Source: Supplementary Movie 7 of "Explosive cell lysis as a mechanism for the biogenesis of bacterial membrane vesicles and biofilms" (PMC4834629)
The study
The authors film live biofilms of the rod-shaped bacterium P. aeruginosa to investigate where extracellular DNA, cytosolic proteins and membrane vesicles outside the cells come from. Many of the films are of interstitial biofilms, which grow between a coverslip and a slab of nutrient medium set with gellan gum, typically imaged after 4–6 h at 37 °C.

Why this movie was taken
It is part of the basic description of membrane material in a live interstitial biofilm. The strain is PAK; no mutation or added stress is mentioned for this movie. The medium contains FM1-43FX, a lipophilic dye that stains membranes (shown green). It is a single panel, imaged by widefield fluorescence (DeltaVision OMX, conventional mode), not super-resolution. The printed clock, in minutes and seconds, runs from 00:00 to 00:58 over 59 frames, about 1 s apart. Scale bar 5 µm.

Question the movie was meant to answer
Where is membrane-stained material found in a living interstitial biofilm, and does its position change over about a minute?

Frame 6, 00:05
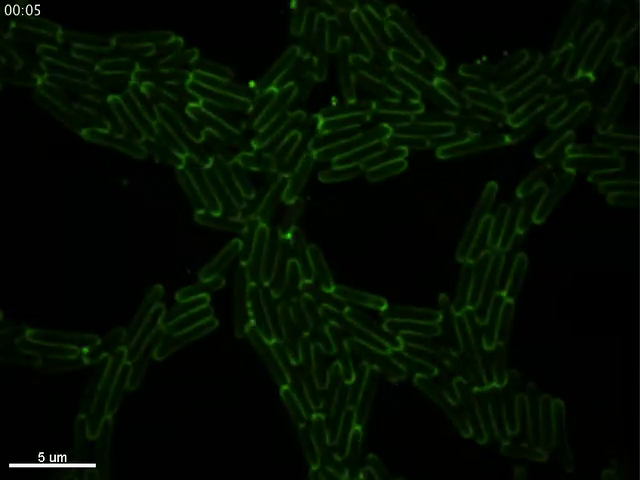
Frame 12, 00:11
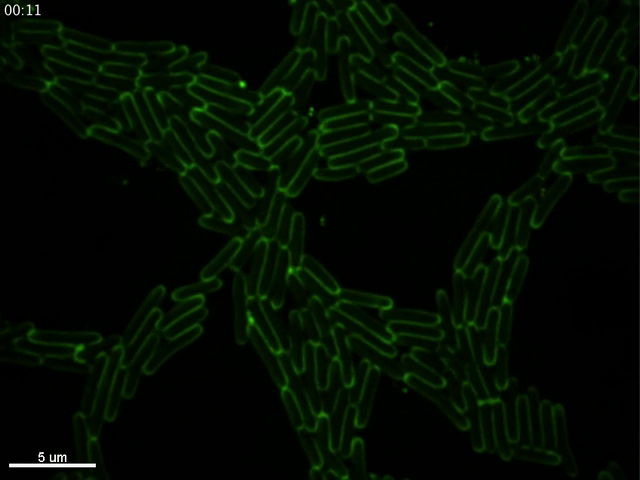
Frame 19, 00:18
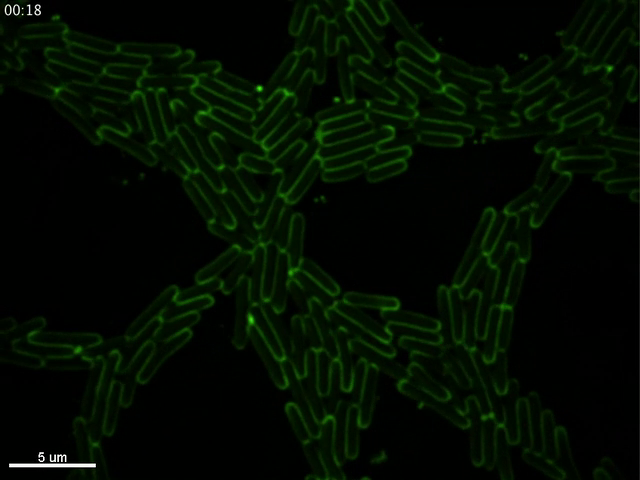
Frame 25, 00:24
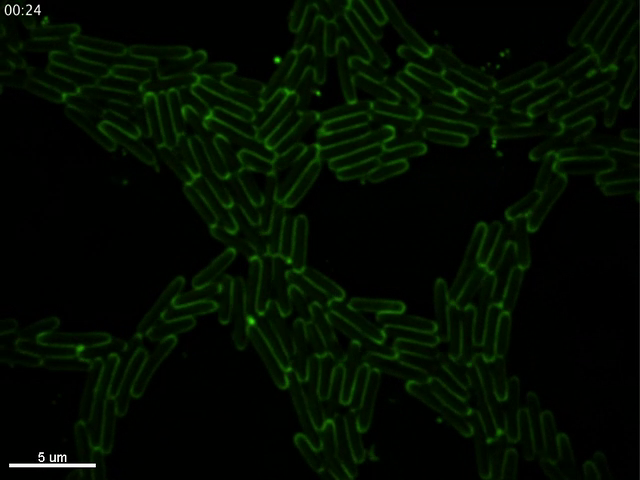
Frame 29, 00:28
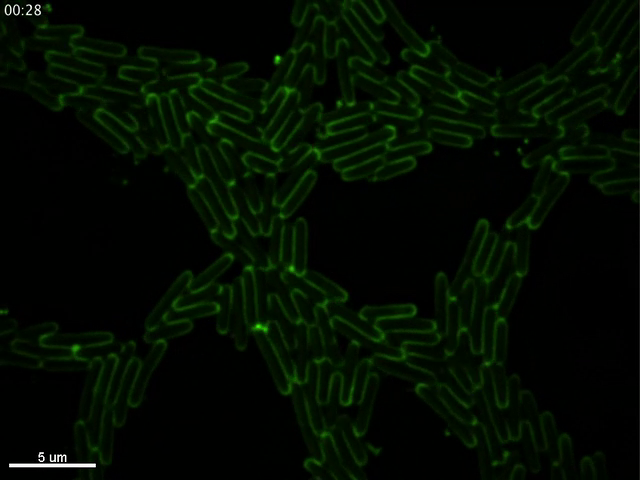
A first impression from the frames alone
Rods gather a membrane bead row into one spot, reopen it into a bar, and haul it down the branch as a flexible chain. Frames: a row of 3-4 beads between two rods contracts to a compact spot by about 00:10. It opens across a rod pole at about 00:25, stays a two-lobed bar past 00:40, then becomes a kinked and later flattened beaded row. It travels about 3.7 µm between 00:18 and 00:58, mainly with the lower rod's pole and later against the rods behind. Inference: the pieces stick to each other and to a pole, so cell traffic works the material as a soft, chained aggregate. Reversible gathering argues against a rigid dye crystal, but new material joining the cluster is not excluded. Transport of vesicle clusters by twitching cells would be an active way of spreading their contents.

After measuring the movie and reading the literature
Moving bacteria carry a clump of membrane beads
In a one-minute film of a living Pseudomonas biofilm, one bright clump of stained membrane held between moving rods is carried nearly 4 micrometres and bends into a string of beads, but its brightness changes too much early on to show that the same material was gathered and then reopened.

One clump of membrane-stained material (1 tracked, 1 movie) is carried through this biofilm by its moving cells and bends like a string. The more striking claim, one parcel gathered and then reopened, fails the test that could be run. Tests of pili, adhesion and composition could not be run.

Three beads lie in the seam between two rods at frames 8-9. Their spacing closes at frame 10, and at frame 11 one bright spot with a faint tail sits where three rods meet. Frames 1-8 are blurred by compression, so only the end of gathering is well recorded. The spot hardly moves until frame 25. A neighbouring rod then slides in, bringing a bright pole patch, and within one frame the spot becomes a bar.

Signal is not conserved there. It rises 1.45-fold in one frame and 1.59-fold in three; control spots exceed 1.20 and 1.36 in about 5% of cases and 1.53 and 2.14 in about 1%. It had already changed about 1.5-fold at frames 10-11 and 22-25. A box round the junction gains only 3-5%, but rod outlines leave it too. Incoming membrane, focus change and spreading all remain possible.

The second change is cleaner. Between frames 42 and 49 the bar kinks into a bead row at nearly constant signal, then curves; after 49 the signal falls by about a fifth. A rigid crystal would not bend. The clump travels about 3.8 µm between frames 19 and 59. From 30 to 45 it moves roughly with the lower and side rods, unlike the left rod pole, which excludes stage drift. Glue and pinching are not separated.

Two other spots, picked by eye and unmeasured, open into beads; one was first carried between rods. No other movie viewed repeats carriage (0 of 3). Movie 8 shows bendable chains, but there a rod slides away and leaves its vesicles behind.

The authors already report dynamic particles among migrating cells, linked in chains, tethered to cells and squashed between them. In Myxococcus, tubes appear as cells move apart and gliding cells leave vesicles behind; vesicle chains link cells. Nine searches found no report of this particular carriage. What remains new is one measured path and shape sequence: a modest mechanical extension. Twitching is the likely drive by established knowledge; spreading of vesicle contents is speculation.

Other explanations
1. New material joins, or hidden material enters focus, at frames 25-28: about 55% as a contributor. For: rises of 1.45- and 1.59-fold; the spot had already brightened at 22-25 with little shape change, which suits focus change; a rod with a bright pole patch slides in, the patch lying beside the bar at 26 and merged at 27. Against: junction box rises only 3-5%, and about 1% of controls change by 1.53 or more in one frame.
2. Bar is mostly overlapping pole membranes: about 15%. For: pole contacts are bright throughout. Against: it survives as a row outside the rod outlines at frames 45-59.
3. Early bead row is a codec artefact: about 5%. Against: beads still visible at frames 8-10.
4. Rigid dye crystal: under 5%. Against: kinks and curves.
5. Stage drift: under 3%. Against: neighbouring poles move by different vectors.
6. Pinning between rods without adhesion: about 50% versus sticking. Squeezing suffices for frames 11-42; the end bead staying by the lower rod's shoulder in frames 45-54 favours some tethering.

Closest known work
Nearest: PMC4834629 (opened, source): same strain, dye and material; chains tethered to cells and squeezed between them among migrating cells. New beyond it: a measured 3.8 µm path and shape sequence for one clump.
PMC3721248 (opened in passages): Myxococcus; flexible membrane tubes seen as connected cells move apart, and gliding cells leave tubes and vesicles in slime. Same: cell movement rearranges extracellular membrane. Differs: tube pulling and deposition, not carriage.
PMC4158809 (opened in passages): Myxococcus vesicle chains attached to or linking cells; EM and proteomics.
Not opened, search excerpt only: PMC4932553 (motile bacteria propel synthetic liposomes), PMC3110197 (nanopods deploying vesicles), PMC10682433 (eRNA/eDNA fibres in P. aeruginosa biofilm, a possible glue, untested here).

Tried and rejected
Thresholded sums showed a rise in the bead-to-spot step, but spreading and codec sharpening bias them, so unthresholded discs, a fixed box and control spots were used. The fixed box did not settle conservation, because rod outlines enter and leave. The connected-component track follows only one end bead after frame 45; a local centroid replaced it for the chain. Stage drift and a rigid crystal were rejected. Movie 2 is too hazy at overview to decide; Movie 9 shows lysis and debris, no carriage. Another bright patch in the main movie turns into a bright bent line in frames 36-54; it was not counted because it may be a cell outline.

